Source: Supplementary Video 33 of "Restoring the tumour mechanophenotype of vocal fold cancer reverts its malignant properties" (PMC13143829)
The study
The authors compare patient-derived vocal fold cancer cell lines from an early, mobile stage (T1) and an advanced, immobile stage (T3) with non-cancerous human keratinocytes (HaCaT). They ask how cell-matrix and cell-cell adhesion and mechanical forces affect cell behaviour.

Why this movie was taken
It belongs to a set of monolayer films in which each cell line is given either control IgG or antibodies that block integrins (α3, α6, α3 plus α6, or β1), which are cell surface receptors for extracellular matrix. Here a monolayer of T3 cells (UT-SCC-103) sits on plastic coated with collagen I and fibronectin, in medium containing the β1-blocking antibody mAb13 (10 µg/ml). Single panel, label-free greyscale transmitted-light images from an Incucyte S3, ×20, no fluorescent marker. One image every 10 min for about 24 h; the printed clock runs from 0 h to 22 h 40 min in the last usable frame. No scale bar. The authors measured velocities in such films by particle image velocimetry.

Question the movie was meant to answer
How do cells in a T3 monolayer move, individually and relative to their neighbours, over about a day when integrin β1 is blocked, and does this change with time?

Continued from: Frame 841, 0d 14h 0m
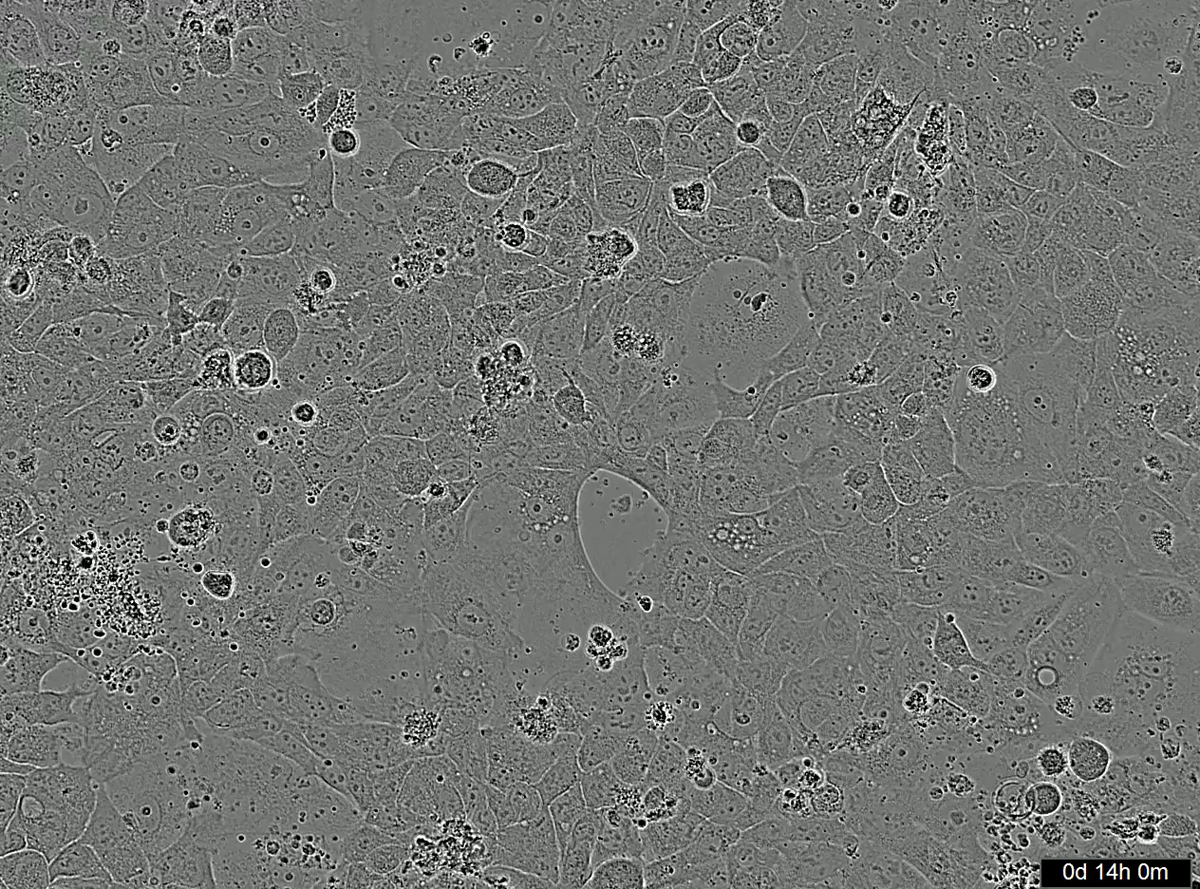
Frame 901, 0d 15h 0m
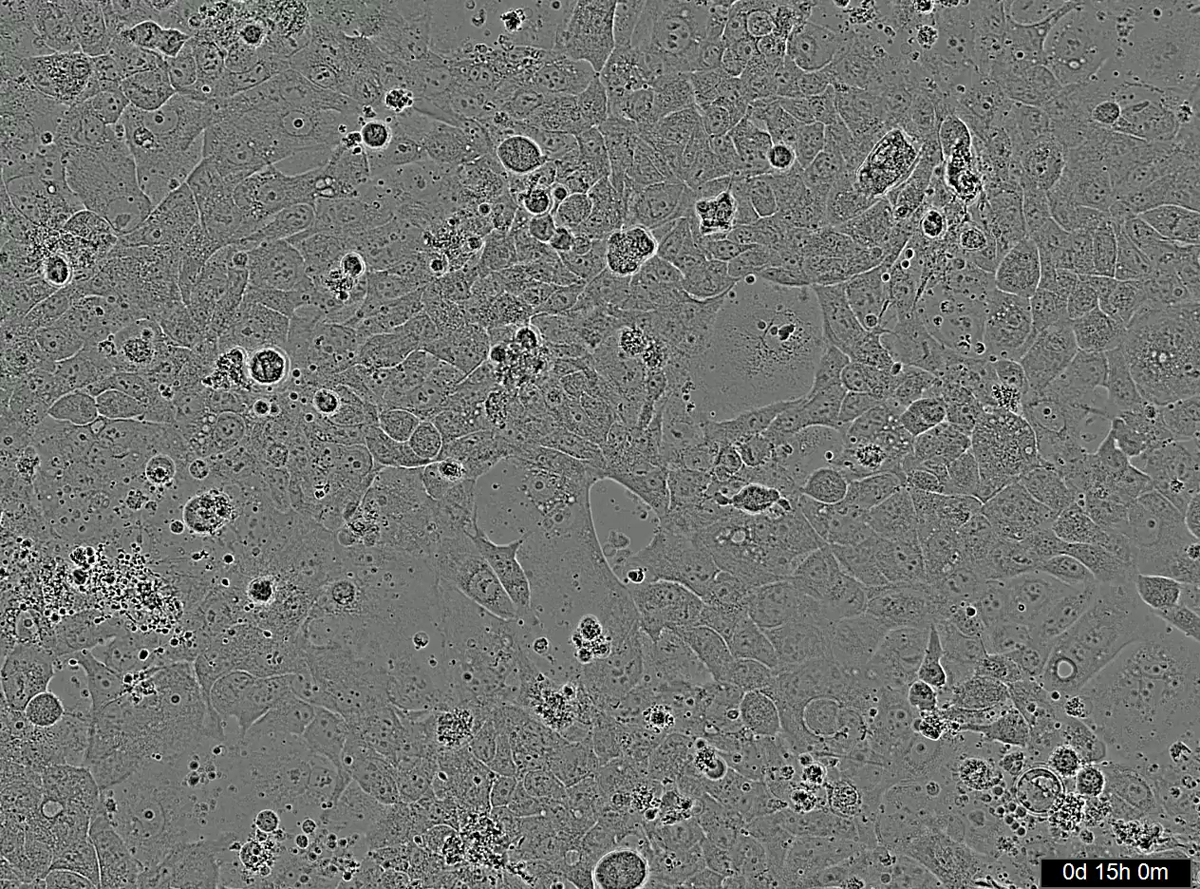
The sheet keeps shifting together while its openings are redistributed. Much of the upper-middle sheet drifts toward the right and bottom, carrying dead remains, consistent with junction-coupled motion. The lens-shaped cell above the thin area divides by 14h 20 min and its daughters flatten by about 14h 30 min, so its drawing up was mitotic entry. The thin area broadens as cells along its lower border straighten into a taut margin. Just below, a smaller clearing opens by 14h 30 min, then is largely covered again, so protrusion under β1 blockade still answers local retraction.

The giant's opening finally narrows as the giant's margin approaches the opposite rim. On the giant's other side, neighbours draw back, leaving a tailed cell by 14h 50 min, perhaps because load has shifted there. The smooth patch they expose holds the giant's own nuclei at its edge, so it is probably thin cytoplasm rather than bare substrate.

In the upper right, two granular bodies contract into compact clumps without leaving holes. One is the collapsed arch cell from the rim of the largest gap, carried along by the sheet. Right of the giant's opening, another cell becomes dark and spiky by 14h 50 min; mitotic rounding, lost grip or death could explain it.

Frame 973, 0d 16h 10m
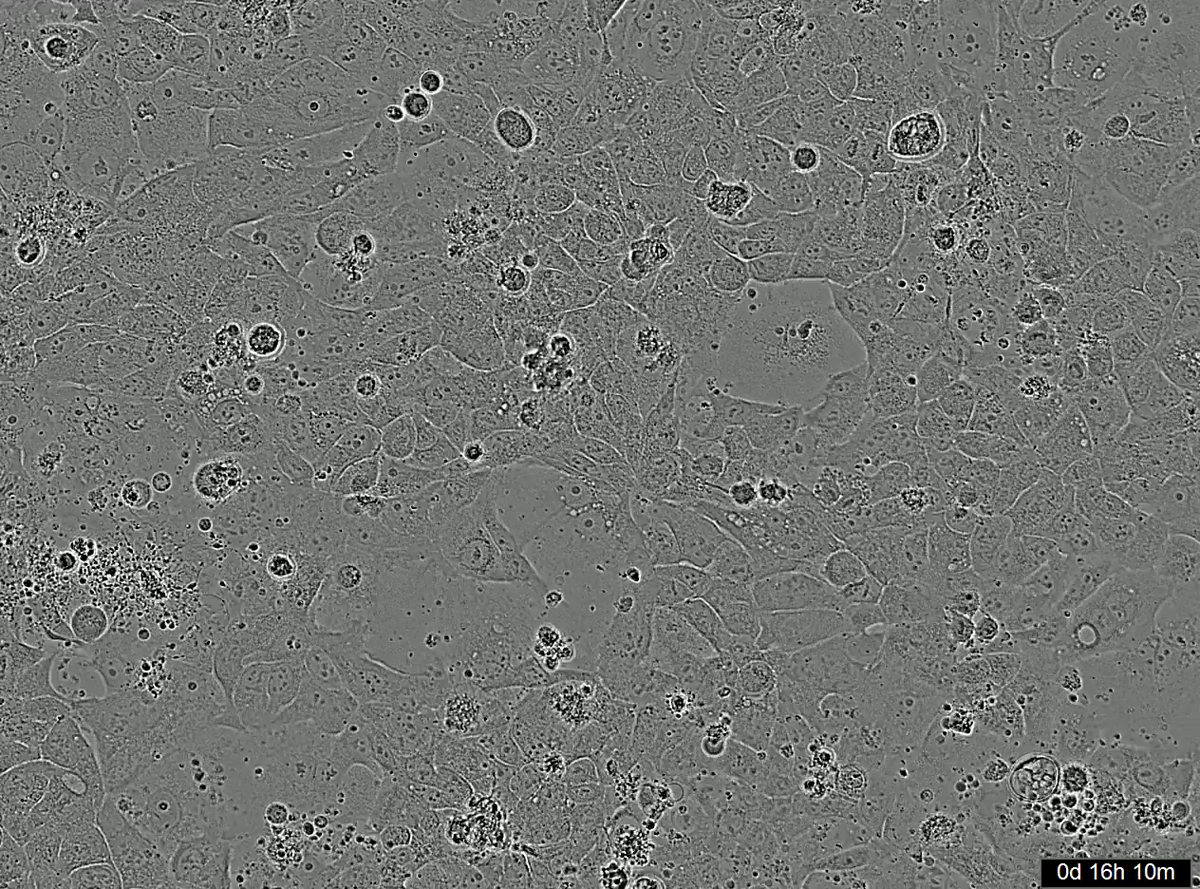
The sheet finally seals the binucleate giant's opening, so a balance that held for hours tips toward closure about seven hours after the opening appeared. The slit narrows steadily, is still a thin crescent at 15h 50 min and is covered by about 16h, while the tailed cell on the giant's other side broadens and spreads again. Traction therefore still operates under β1 blockade, probably helped by tension shared through junctions.

The dark, spiky cell right of that opening shortens to an oval by 16 h and is two bodies by 16h 10 min, so mitosis now best explains its drawing up. At the bottom, a large sphere blebs at 15h 10 min, looks two-lobed at 15h 20 min, but becomes a granular cluster by 16 h. Failed division or death both fit.

The thin area shifts rightward with its border rather than enlarging, and its granules stay clustered centrally, favouring one very flat cell over littered substrate. In the upper right, one supposedly dead clump becomes a smoother-edged, vesicle-filled oval, making its death less certain.

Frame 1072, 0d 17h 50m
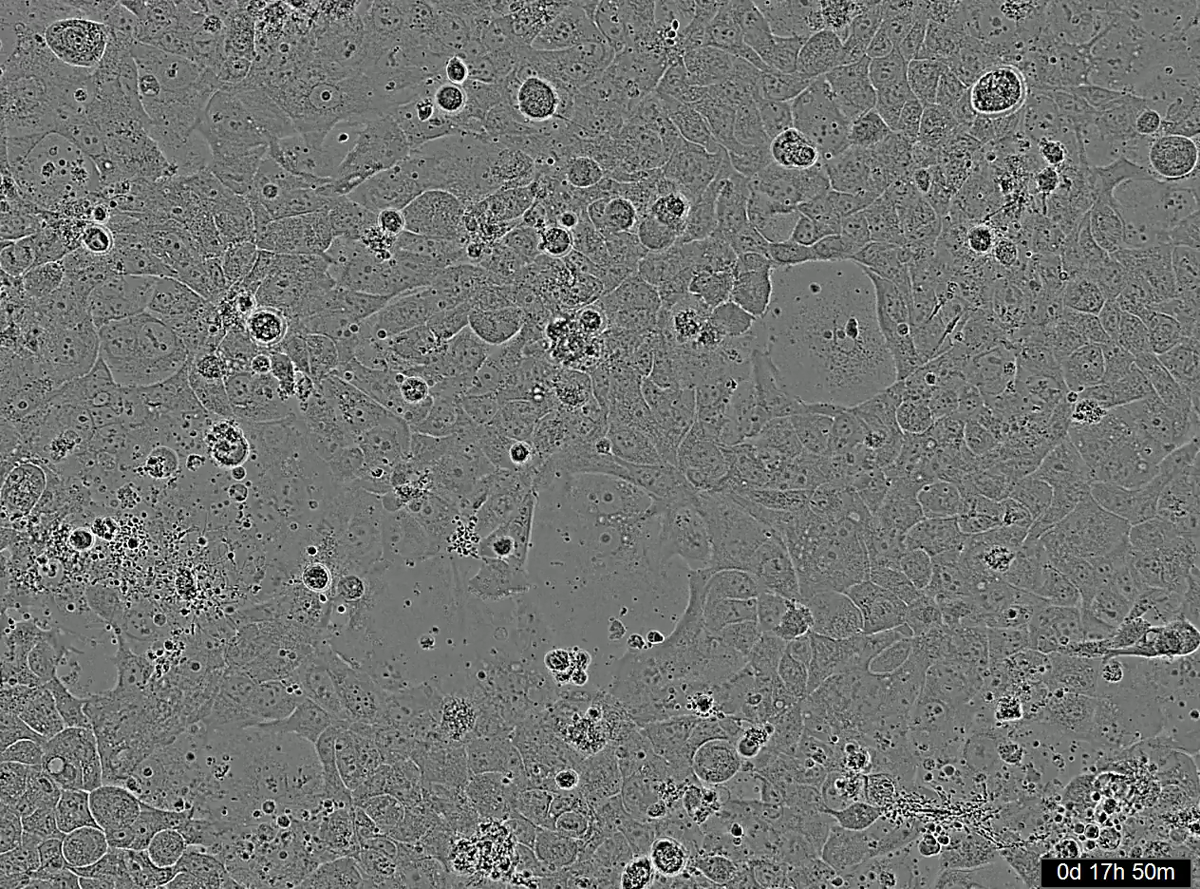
The sheet keeps drifting as a coupled layer, its upper part now moving to the right and toward the top while the lower centre lags, so neighbours probably share motion through junctions while local anchorage varies. Below centre, neighbours draw off the binucleate giant. The clear area they expose is its very thin cytoplasm, since both nuclei and their ring of vesicles stay in view, so its smooth, receding border marks withdrawal from a spread cell rather than a hole.

Division continues: the dark pair right of the former opening flattens by about 17 h, confirming mitosis, and a large cell on the thin area's left rim rounds from 16h 40 min, then gives way to smaller angular cells by 17h 50 min. On the giant's left, a large cell rounds by 17 h, blebs at 17h 30 to 17h 40 min and re-spreads a ruffled margin by 17h 50 min, favouring blebbing division over death.

Near the right edge, the flat vacuolated cell becomes a smooth sphere by 17h 10 min, breaks into two or three unequal bodies by 17h 30 to 17h 40 min, then flattens as one granular mass, consistent with abnormal cytokinesis. Several lower-left neighbours develop thicker outlines by 17h 30 min, perhaps because contraction exceeds their weakened basal grip.

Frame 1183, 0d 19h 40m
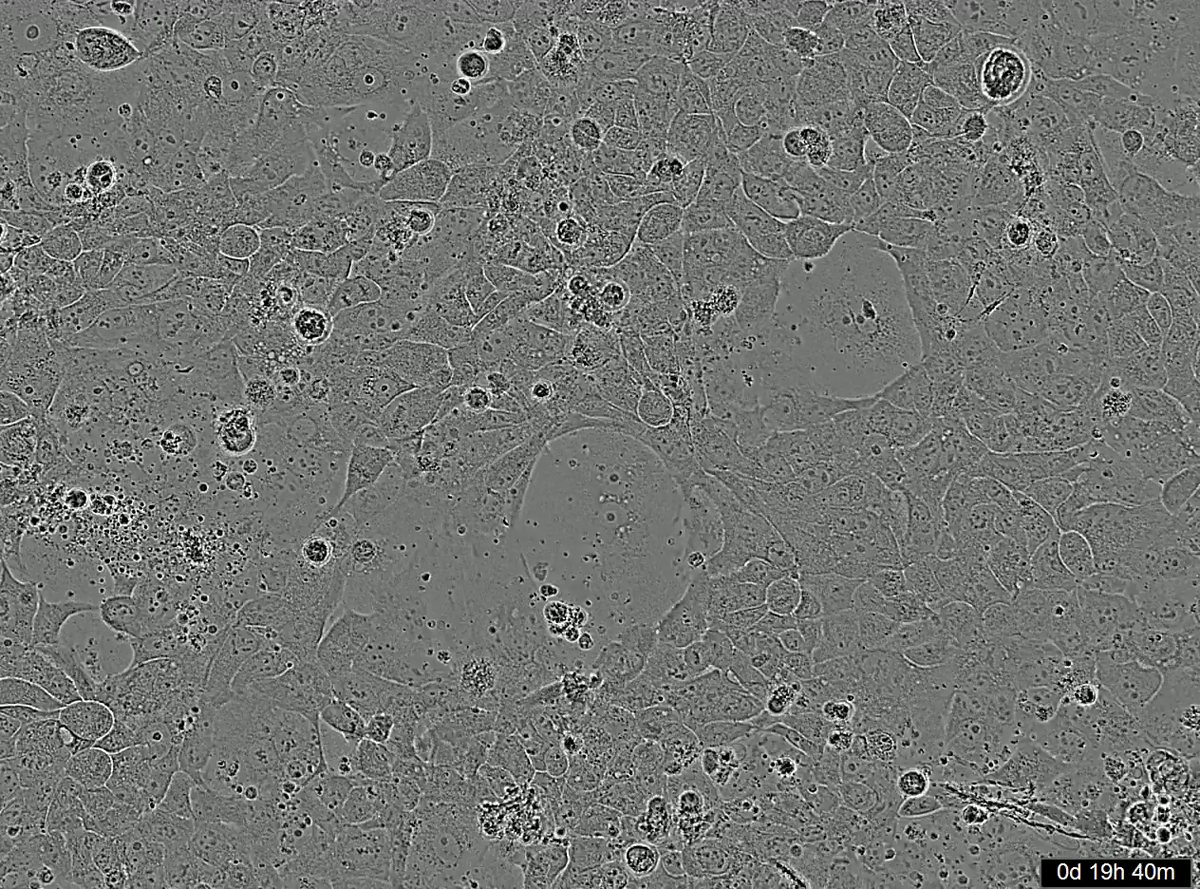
The sheet still moves as a coupled layer, now drifting right and upward through its upper centre while the granule field at the left lags. That mismatch probably loads cells between them: one left of centre is drawn into a tail by 19h 40 min. Below centre, cells bordering the binucleate giant elongate around it in a smooth arch, which suggests shared tension along joined cells. The giant's nuclei stay in view within the arch, so the cells frame a flat cell, not a gap. The thin area's rim sharpens to a peak around 19 h, then rounds again, so its tension also shifts.

Contraction remains reversible. The granular mass near the right edge flattens into an elongated cell by about 18h 20 min, as expected after mitotic rounding. Many thickened lower-left cells also spread, favouring temporary contraction over lasting loss of grip. Right of centre, a rounded cell becomes two-lobed by 19h 20 min and no longer stands out at 19h 40 min, consistent with division.

A long-rounded upper sphere breaks into granular clumps by 19 h, probably dying, without opening a hole.

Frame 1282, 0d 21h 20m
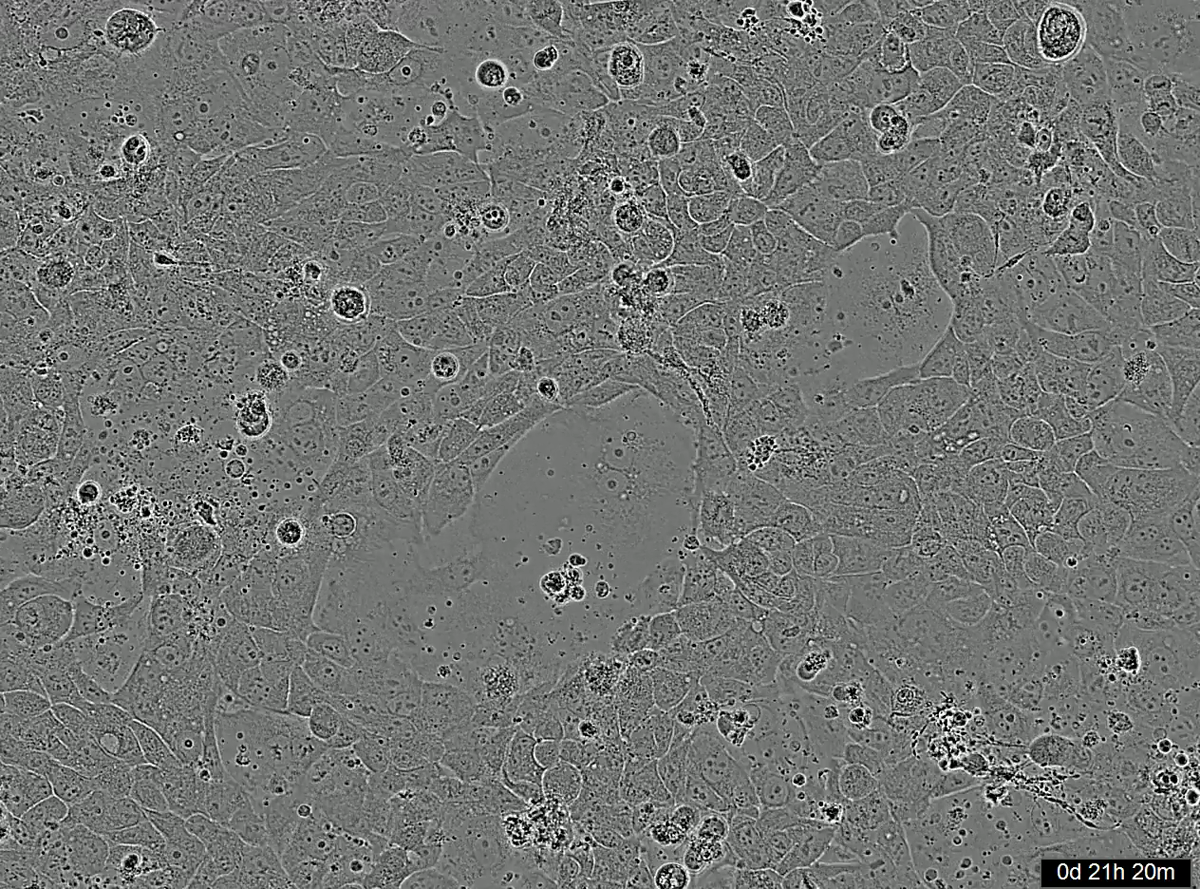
The sheet still drifts right and upward through its upper half, and its unequal motion now exposes more of the binucleate giant while the thin area shrinks. Below centre, the arch rim retreats upward and to the left, its cells straightening along a sloping margin, as expected if joined neighbours pull harder than their weakened basal grip resists. The giant stays flat behind them with both nuclei visible; whether it also spreads outward cannot be told. The thin area instead narrows as its left-hand neighbours move in faster than its far rim recedes, while that rim is drawn back into a peak. Traction thus persists under β1 blockade but is unevenly balanced.

Left of centre, the tailed cell shortens by 20h 10 min, stretches again into a spindle, and lies flat among its neighbours by about 21 h, so its tail was temporary strain. Above it, a round cell shows a bar at 19h 50 min, probably a metaphase plate, and no longer stands out by 20h 10 min, consistent with division. The lens-shaped cell at the upper left rounds without dividing. Toward the lower right, a granular cluster appears by 20h 30 min, either from a dying cell or from gathered remains.

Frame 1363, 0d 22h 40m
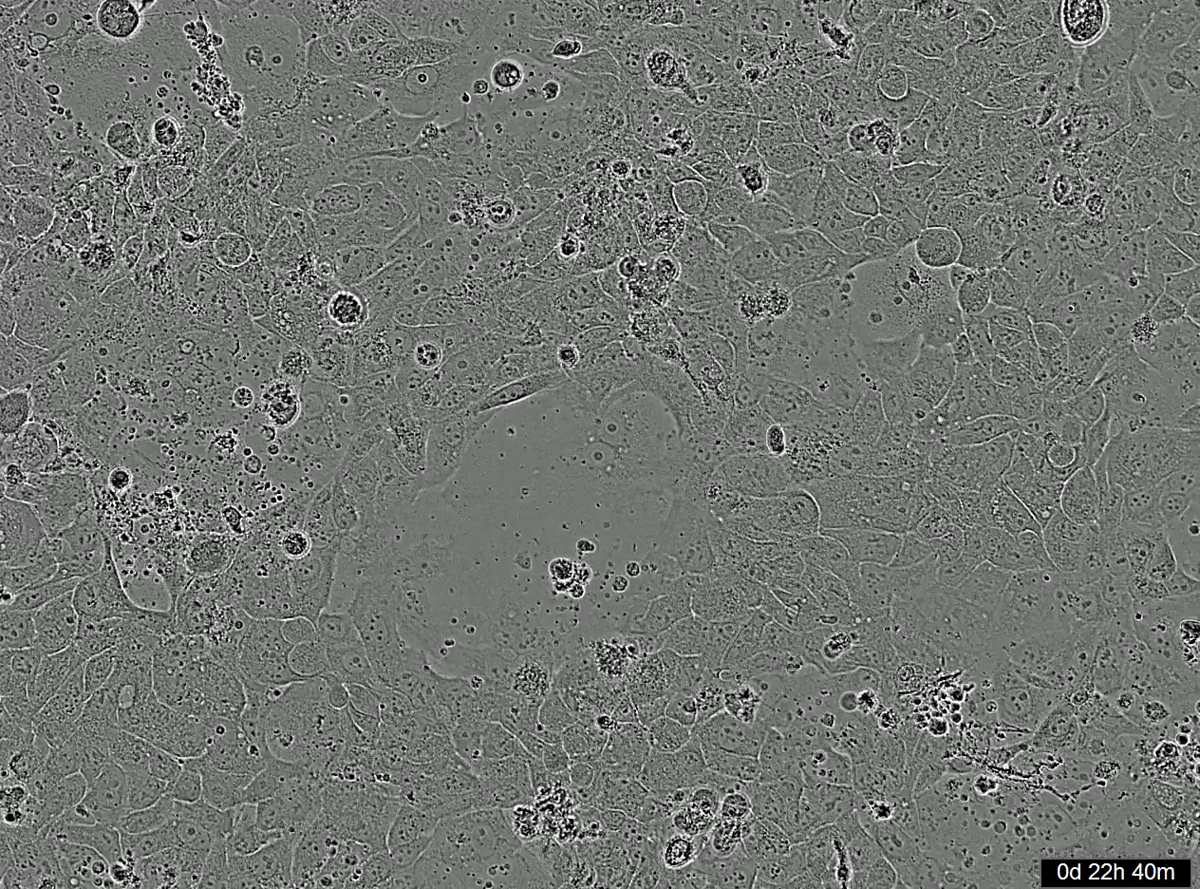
The sheet ends the film still coupled and mobile, with protrusion and contraction trading places cell by cell. The thin area right of centre shrinks sharply as neighbours spread over its lower-left side. A cell on its upper rim draws into a lens by 22h 10 min and a smooth sphere by 22h 20 min, probably entering mitosis; it has not divided.

Below centre, two neighbouring cells beside the binucleate giant draw up into dark, angular bodies by 21h 30 min, become four at 21h 40 min and are flat again by 22h. Two nearly simultaneous divisions with re-spreading in about 20 min explain this best; the two may be sisters. The giant itself remains flat, both nuclei visible, while the opposite rim keeps withdrawing from it.

Toward the left edge, several cells round from about 22h, and a pale patch beside the granule field, already present at 21 h, gains a sharp, smooth rim by 22h 10 min, consistent with tension exceeding local anchorage. β1 blockade therefore leaves crawling, closure and division possible after nearly 23 h; only the IgG control can show how much it impairs them.

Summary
This T3 carcinoma sheet behaves as a tensed layer: actomyosin presumably pulls on cell-cell junctions and on whatever matrix grip remains with β1 blocked. Tension won first: smooth-rimmed open substrate doubled to about 3% of the field by 2 to 3 h and stayed there until about 9 h. Spreading then won: the round hole closed by about 9 h 20 min, the lower-right gap by 11 h, the largest gap by 13 h 30 min, and an opening beside a binucleate giant by about 16 h, seven hours after it appeared. From about 12 h 30 min much of the sheet drifted together, while the left granule field lagged. The two late clear areas were not both holes: the one below centre held the giant's two nuclei, and the one right of centre was probably also a very flat cell. Cells divided and re-spread throughout, and many apparently dying cells were lost without tearing the layer. β1-blocked cells therefore still protrude, perhaps through αv integrins or residual β1.

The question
Cells move mostly with their neighbours: they advance as margins, stretch as joined bridges and later drift as a layer. Individual movement is mainly local spreading, retraction and rounding. Behaviour changes with time, from gap opening, through closure (about 9 to 16 h), to drift. Image velocimetry, leaving out a plate shift at about 12 h that other films share, gives motion about 40% faster after 13 h than before 11 h, with alignment (0 random, 1 parallel) rising from about 0.4 to 0.7. In the companion T3 IgG film, the same measure of open substrate found almost none at any time. Its motion was about 20% faster than here over the first 11 h and similar after 13 h; it too drifted together, mainly at 11 to 15 h. Early gaps and slower early motion thus fit β1 blockade, but later speed and drift are not specific to it. One field per condition, with gaps already present here at the start, cannot establish cause.

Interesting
1. Two giant flat cells meet opposite fates. The multinucleate one left of centre retracts, fills with vacuoles and bursts at 6 h 50 min; the binucleate one below centre stays flat from about 3 h to the end while neighbours pull off it. Polyploid cells may differ in how much grip they keep without β1. The fates are certain; the reason is a guess. Nuclear and membrane labels, traction microscopy and αv blockade would test it.

2. Apparently dying cells, including that giant, usually leave no hole, although one loss near 4 h 20 min did. In other epithelia, neighbours seal such sites with basal lamellipodia and a purse string (PMC7810754); that may work here unless local tension is high. I am moderately sure of continuity, less sure of death. Caspase and membrane-integrity reporters with E-cadherin imaging, with and without E-cadherin blockade, would test it.

3. Some cells bleb violently or turn dark and angular and then divide, as at 6 h, 13 h 40 min and 21 h 40 min. Weak adhesion or high cortical contractility could destabilise mitotic cortices. I am fairly sure this occurs, but not that β1 blockade causes it. Histone and myosin reporters, compared with IgG, would test it.

